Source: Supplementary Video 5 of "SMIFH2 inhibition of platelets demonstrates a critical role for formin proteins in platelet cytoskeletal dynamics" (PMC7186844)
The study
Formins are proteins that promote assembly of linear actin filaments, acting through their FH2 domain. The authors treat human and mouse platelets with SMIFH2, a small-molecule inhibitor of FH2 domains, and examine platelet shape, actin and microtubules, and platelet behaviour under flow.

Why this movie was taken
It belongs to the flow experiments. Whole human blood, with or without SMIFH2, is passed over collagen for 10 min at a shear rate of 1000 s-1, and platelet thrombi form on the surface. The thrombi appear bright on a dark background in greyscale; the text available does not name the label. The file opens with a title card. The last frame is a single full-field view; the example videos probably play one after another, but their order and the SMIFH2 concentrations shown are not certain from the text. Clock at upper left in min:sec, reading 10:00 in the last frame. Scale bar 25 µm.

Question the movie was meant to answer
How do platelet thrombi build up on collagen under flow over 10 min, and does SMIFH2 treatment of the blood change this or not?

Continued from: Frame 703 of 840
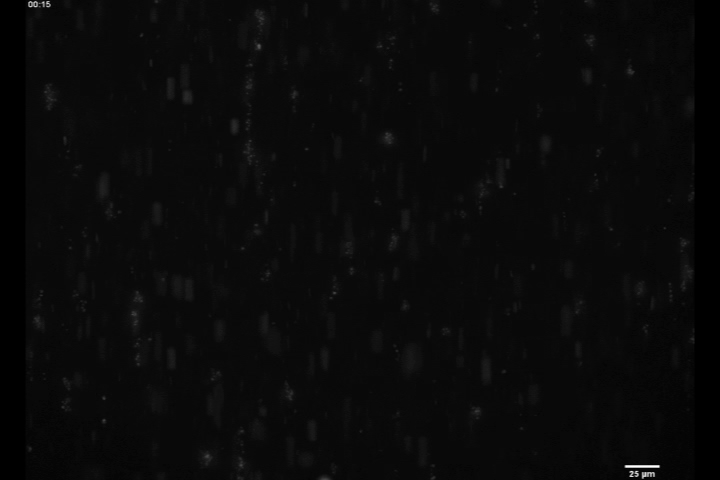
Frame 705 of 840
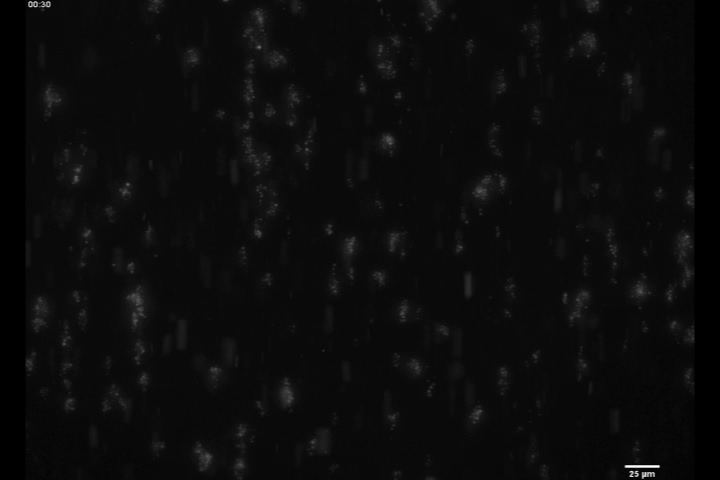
Platelets in 50 µM SMIFH2 are recruiting others to the early deposits and still seeding new ones, so the collagen carries dozens of small thrombi by 00:30. The brightest row near one side has stayed in place and become a granular mound with a hazy halo, as expected once platelets stack above the focal plane, with looser clusters trailing along the flow. The longest row has branched and now spans roughly 160 µm with gaps, while many deposits, often 10 to 15 µm wide, have appeared on collagen that was bare at 00:15.

The early anchoring test is therefore passed: seeding is at least broadly comparable to untreated blood at this reading. Capture, firm adhesion and αIIbβ3 bridging probably need little FH2 activity, or Arp2/3-built actin compensates, provided enough drug reached its targets. Arrival time and donor could hide a modest difference. The traceable larger clusters persist, but cohesion and contraction need taller thrombi and longer exposure to shear.

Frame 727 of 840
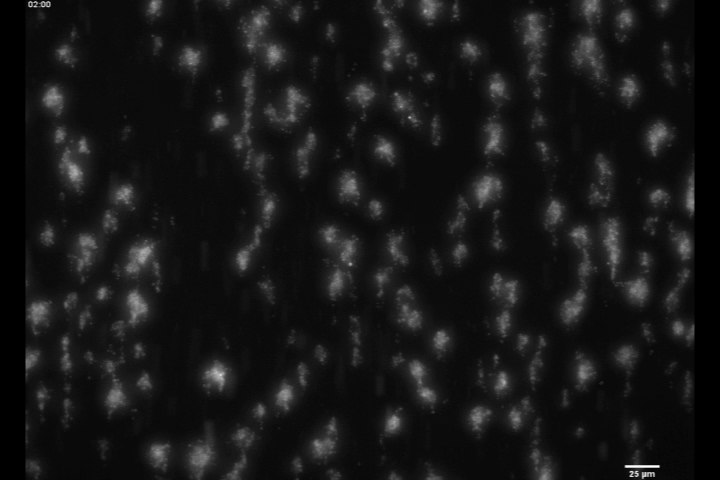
Platelets in 50 µM SMIFH2 are stacking on attached neighbours, so by 02:00 the loose clusters have become dense, hazy mounds, many 15 to 25 µm across. Many new deposits appear on bare collagen until about 01:00, after which only a few are added and growth is mainly at existing sites. The same shift came somewhat later in the untreated run, at about 01:30, so seeding is at least not slowed in this field. ADP and thromboxane A2 release and αIIbβ3 bridging probably still recruit platelets at this dose, though neither is measured here.

Near the brightest early mound, a loose cluster becomes compact and bright between 00:45 and 01:00, then joins its neighbour by about 01:45. Platelets stacking in one spot or pulling together could explain this; if they are pulling, some contractility remains, but focus and overlap prevent a firm reading.

The longest row fills in and ends in a distinct mound. Traceable large clusters keep their places without visible shedding, so early cohesion withstands the flow. Later stability and modest differences in growth remain unresolved.

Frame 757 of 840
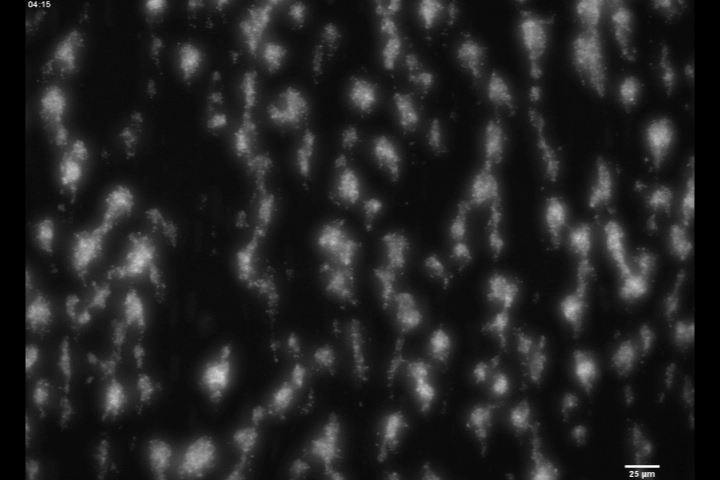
Platelets in 50 µM SMIFH2 keep thickening and linking existing thrombi, with only a few sparse new deposits on bare collagen by 04:15. Mounds gain bright cores and wider halos, as expected when platelets stack in depth. Loose clusters between two neighbouring mounds, about 50 µm apart, join into an oblique bridge by about 03:30, and a nearby row fuses with its end mound to form a V. The longest row gains a granular tail over 03:00 to 03:45. Platelets held in gaps and wakes probably recruit others through αIIbβ3, so bridging still works at this dose.

Several open or lobed clusters become denser without moving. Filling from the stream could explain this as well as contraction, so it cannot show whether myosin remains active.

Two thin rows trailing from one mound keep their places throughout, and no traceable large thrombus is lost. Cohesion thus resembles that of untreated blood near this time, though subtler differences would need measurement.

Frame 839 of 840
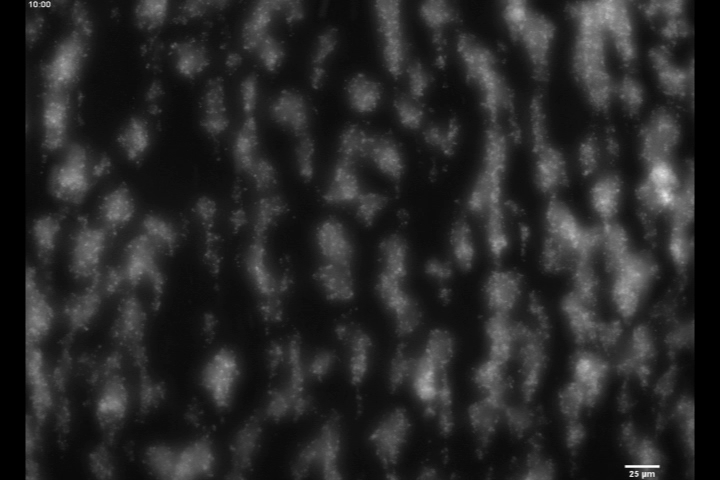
Platelets in 50 µM SMIFH2 continue to accumulate and bridge, so by 10:00 many separate mounds have become broad, branching bands along the flow, much like the untreated end point. The V fills from its apex downstream, and two neighbouring mounds join by 05:15 and later link to others nearby. αIIbβ3 bridging therefore probably still works with formins, and perhaps myosin IIA, inhibited.

The oblique bridge noted earlier looks thinner and less distinct as its neighbours widen, but it dims in step with its end mounds, staying at about 0.43 to 0.5 of their brightness. Fading label and haze from the growing mounds can explain this, so platelet loss from the bridge is not shown, and no large thrombus is visibly lost. In the wake of an older mound that stays put, a narrow tail at 05:00 becomes a bright core by about 06:30, some 20 µm downstream. It grows to 10:00 and creeps about 5 µm farther, probably by capture in sheltered flow. Overall dimming as outlines widen again suggests bleaching or growth out of focus.

These runs show no gross drug block of seeding or growth. With one field per dose, modest effects, contractility and effective drug exposure remain untested.

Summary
Platelets are caught on collagen at arterial-type shear, in other studies through VWF and GPIb. GPVI signalling and activated integrins then hold them, and released ADP and thromboxane A2 recruit more. Here, untreated platelets began on nearly bare collagen at 00:00, formed granular clusters by 00:15 and seeded new deposits, in falling numbers, until about 01:30. They then mainly enlarged existing mounds, with rows trailing along the flow by 03:15 and broad, branching bands by 10:00. Spread slowed throughout, and red-cell stacks late in the run suggest slow flow beside the thrombi.

In 5 µM SMIFH2, platelets had already built mounds at 00:00, covering about as much collagen as untreated platelets at 02:15 to 02:30, so seeding was missed. These thrombi widened and fused until about 07:00, then mostly thickened. Between 08:30 and 09:30 the fluid or flow above them changed; some upper platelet masses shifted or arrived and were held again, while the major thrombi remained at 10:00.

In 50 µM SMIFH2, platelets began as scattered specks, formed clusters by 00:15, seeded mainly until about 01:00, made dense mounds by 02:00, and reached branching bands by 10:00. No large traceable thrombus was visibly lost in any condition.

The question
The movie answers the question partly. Thrombi build by local seeding, then stacking, elongation along the flow and fusion, and SMIFH2 causes no gross block of these steps. The best comparison is untreated against 50 µM: both start nearly bare (frames 217 and 697), carry similar clusters at 00:15 (223 and 703) and end as branching bands (359 and 839). By 02:00 roughly 160 separate sites had been seeded without drug and 180 at 50 µM. In-focus granular platelet area was about 9 and 10% of the field at 01:00, 22% in both at 05:00, and 27 and 29% at 10:00. The 5 µM run supports continued growth and attachment (457, 555, 599) and also ended near 29%, but its head start prevents comparing seeding or rates. One field per dose, with height not measured, cannot exclude modest effects. Normal-looking growth also does not prove that formins are dispensable, because effective inhibition in whole blood is not shown. It does agree with mouse blood lacking mDia1 and Fhod1, which forms normal aggregates on collagen at this shear [PMC8635707].

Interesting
First, platelets extend thrombi in rows along the flow, roughly twice as often on one side (03:15 untreated; also in both SMIFH2 runs). Sheltered wakes, VWF strands or collagen fibres could guide them. I am fairly confident of the pattern, not the cause. Reversing the flow, imaging collagen and VWF, and blocking GPIb would separate these.

Second, an untreated two-lobed thrombus closes its cleft with little gain in footprint (03:45 to 10:00), and open clusters also become denser at 50 µM. Contraction could be persisting despite SMIFH2, but filling or focus could explain it; confidence is low. Confocal volumes with tracked platelets, with and without blebbistatin, would test this.

Third, at 5 µM a platelet lobe almost 40 µm long appears within 15 s at about 09:00 and stays, and a neighbouring core stretches to link two mounds. Upper layers may move or arrive as whole pieces and be held again when flow is disturbed. I am fairly sure of the rearrangement, but not that the drug contributes, since no other run was disturbed this way. Imposing the same stop and restart of flow on treated and solvent-control blood, imaged faster and in depth, would test it.

